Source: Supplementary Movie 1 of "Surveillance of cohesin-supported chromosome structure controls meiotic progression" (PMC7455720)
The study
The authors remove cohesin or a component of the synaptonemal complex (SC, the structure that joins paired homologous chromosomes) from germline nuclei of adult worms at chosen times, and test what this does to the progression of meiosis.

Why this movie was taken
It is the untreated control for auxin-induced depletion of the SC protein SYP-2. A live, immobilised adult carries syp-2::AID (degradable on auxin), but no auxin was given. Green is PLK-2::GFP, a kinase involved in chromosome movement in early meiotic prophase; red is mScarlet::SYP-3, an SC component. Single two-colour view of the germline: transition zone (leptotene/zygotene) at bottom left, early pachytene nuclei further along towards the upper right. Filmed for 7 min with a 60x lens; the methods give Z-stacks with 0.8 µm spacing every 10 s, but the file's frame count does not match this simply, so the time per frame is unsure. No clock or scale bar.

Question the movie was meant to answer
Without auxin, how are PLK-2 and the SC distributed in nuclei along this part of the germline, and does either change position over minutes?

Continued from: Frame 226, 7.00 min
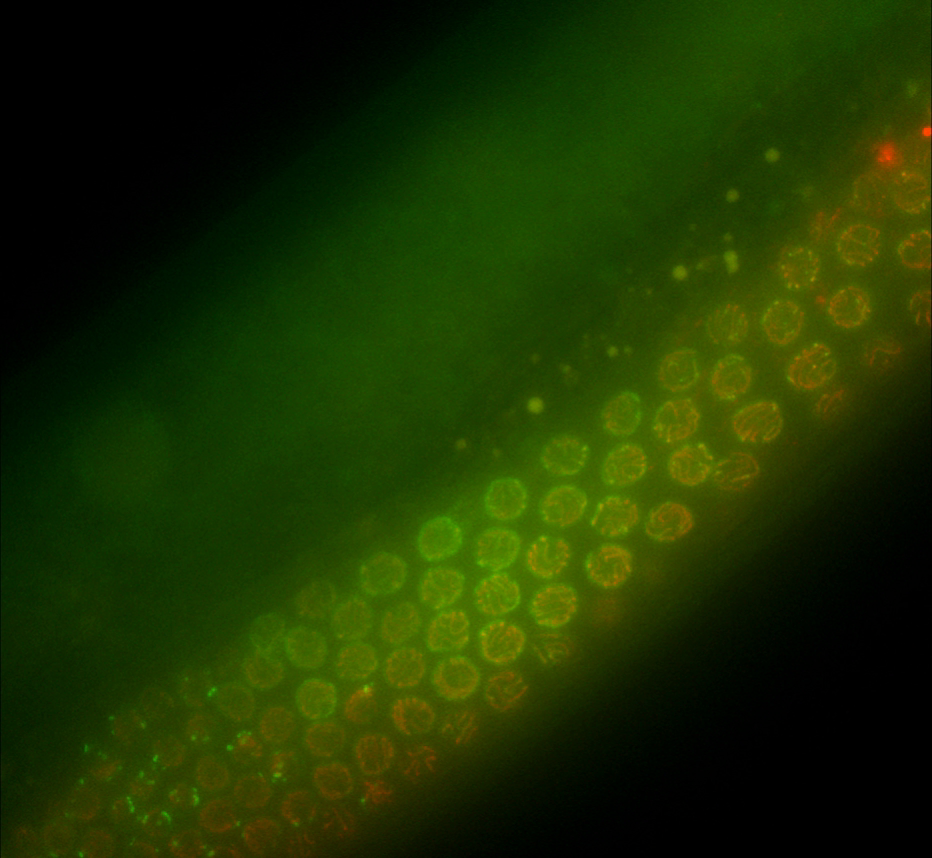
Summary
Nuclei in the worm germline progress through meiosis as they move along the gonad, so position stands in for time. At 0.00 min, many transition-zone nuclei hold PLK-2 in bright foci with faint SYP-3, mixed with rounder nuclei lacking bright foci. In other work, these foci mark pairing centres that dynein pulls along the nuclear envelope during homologue search. Early pachytene nuclei instead have long SYP-3 threads, with PLK-2 along the threads, around the nuclear rim and in some peripheral spots.

The two stages moved differently. From 0.56 to 6.91 min, transition-zone foci regrouped at nearly every time point into dots, dashes and short chains. Pachytene threads bent and changed angle gradually: over one step they hardly moved, and after seven minutes most nuclei could still be recognised by their thread layout. Rows on the gonad's inner side crept by up to half a nuclear diameter relative to outer rows, and some edge nuclei left focus, probably as the worm's body shifted. No nucleus clearly changed its PLK-2 pattern. The standstills near 3.27, 4.20, 4.95 and 7.00 min are one acquired time point shown repeatedly; the movie holds 38 time points about 11 s apart by the labels. PLK-2 brightened briefly near 3.2, 4.1 and 4.9 min together with the gut, so the illumination changed. SYP-3 contrast in early pachytene fell by about a third, mostly in the first four to five minutes, while PLK-2 contrast there held; photobleaching is the simplest cause.

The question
Without auxin, PLK-2 is concentrated in foci in the transition zone and lies on rims and threads in early pachytene, where SYP-3 forms long threads; the 0.00, 4.11 and 7.00 min frames show this clearly. Both signals change position within nuclei over minutes, PLK-2 foci much more than the SC. Comparing 0.00 with 6.91 min shows regrouped foci but largely recognisable threads, and each stage keeps its pattern.

The movie answers the distribution part clearly and the movement part partly: foci are crowded, focus shifts and time points are some 10 s apart, so true speeds and paths cannot be measured. Seven minutes of persistence does not show slow stability, and this control alone cannot show that the SC maintains the later pattern.

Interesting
One nucleus among early pachytene neighbours keeps a one-sided SYP-3 crescent and edge PLK-2 patch from 0.00 to 7.00 min. A small PLK-2 focus beside the patch repeatedly approaches and parts from it, so pairing centres there are still mobile. At least two similar nuclei lie nearby at the transition-zone border, so this one may be a straggler in an uneven transition, with its state set independently of shared cytoplasm. The persistence is clear; the cause is a guess. Staining for HTP-3, SYP-1 and phosphorylated SUN-1, or following such nuclei for hours, would test this and distinguish delay from impending apoptosis.

Several pachytene nuclei keep bright PLK-2 spots at the rim, some apparently at thread ends, in nearly the same place over minutes. Pairing centres may retain kinase after synapsis but move less. I am fairly sure of the spots and of their lower mobility, less of their identity; labelling ZIM proteins and HIM-8 would test it.

At the outer edge beside the transition zone, one nucleus shows a PLK-2 focus that brightens between 3.5 and 3.8 min and gains a partner at 4.11 min, and the two then shift until one remains clear. Movement into focus is likelier than recruitment, because its SYP-3 threads sharpen as well. Fast three-dimensional imaging with an envelope marker would decide, and with acute dynein depletion it would separate pulling from rotation and focus.

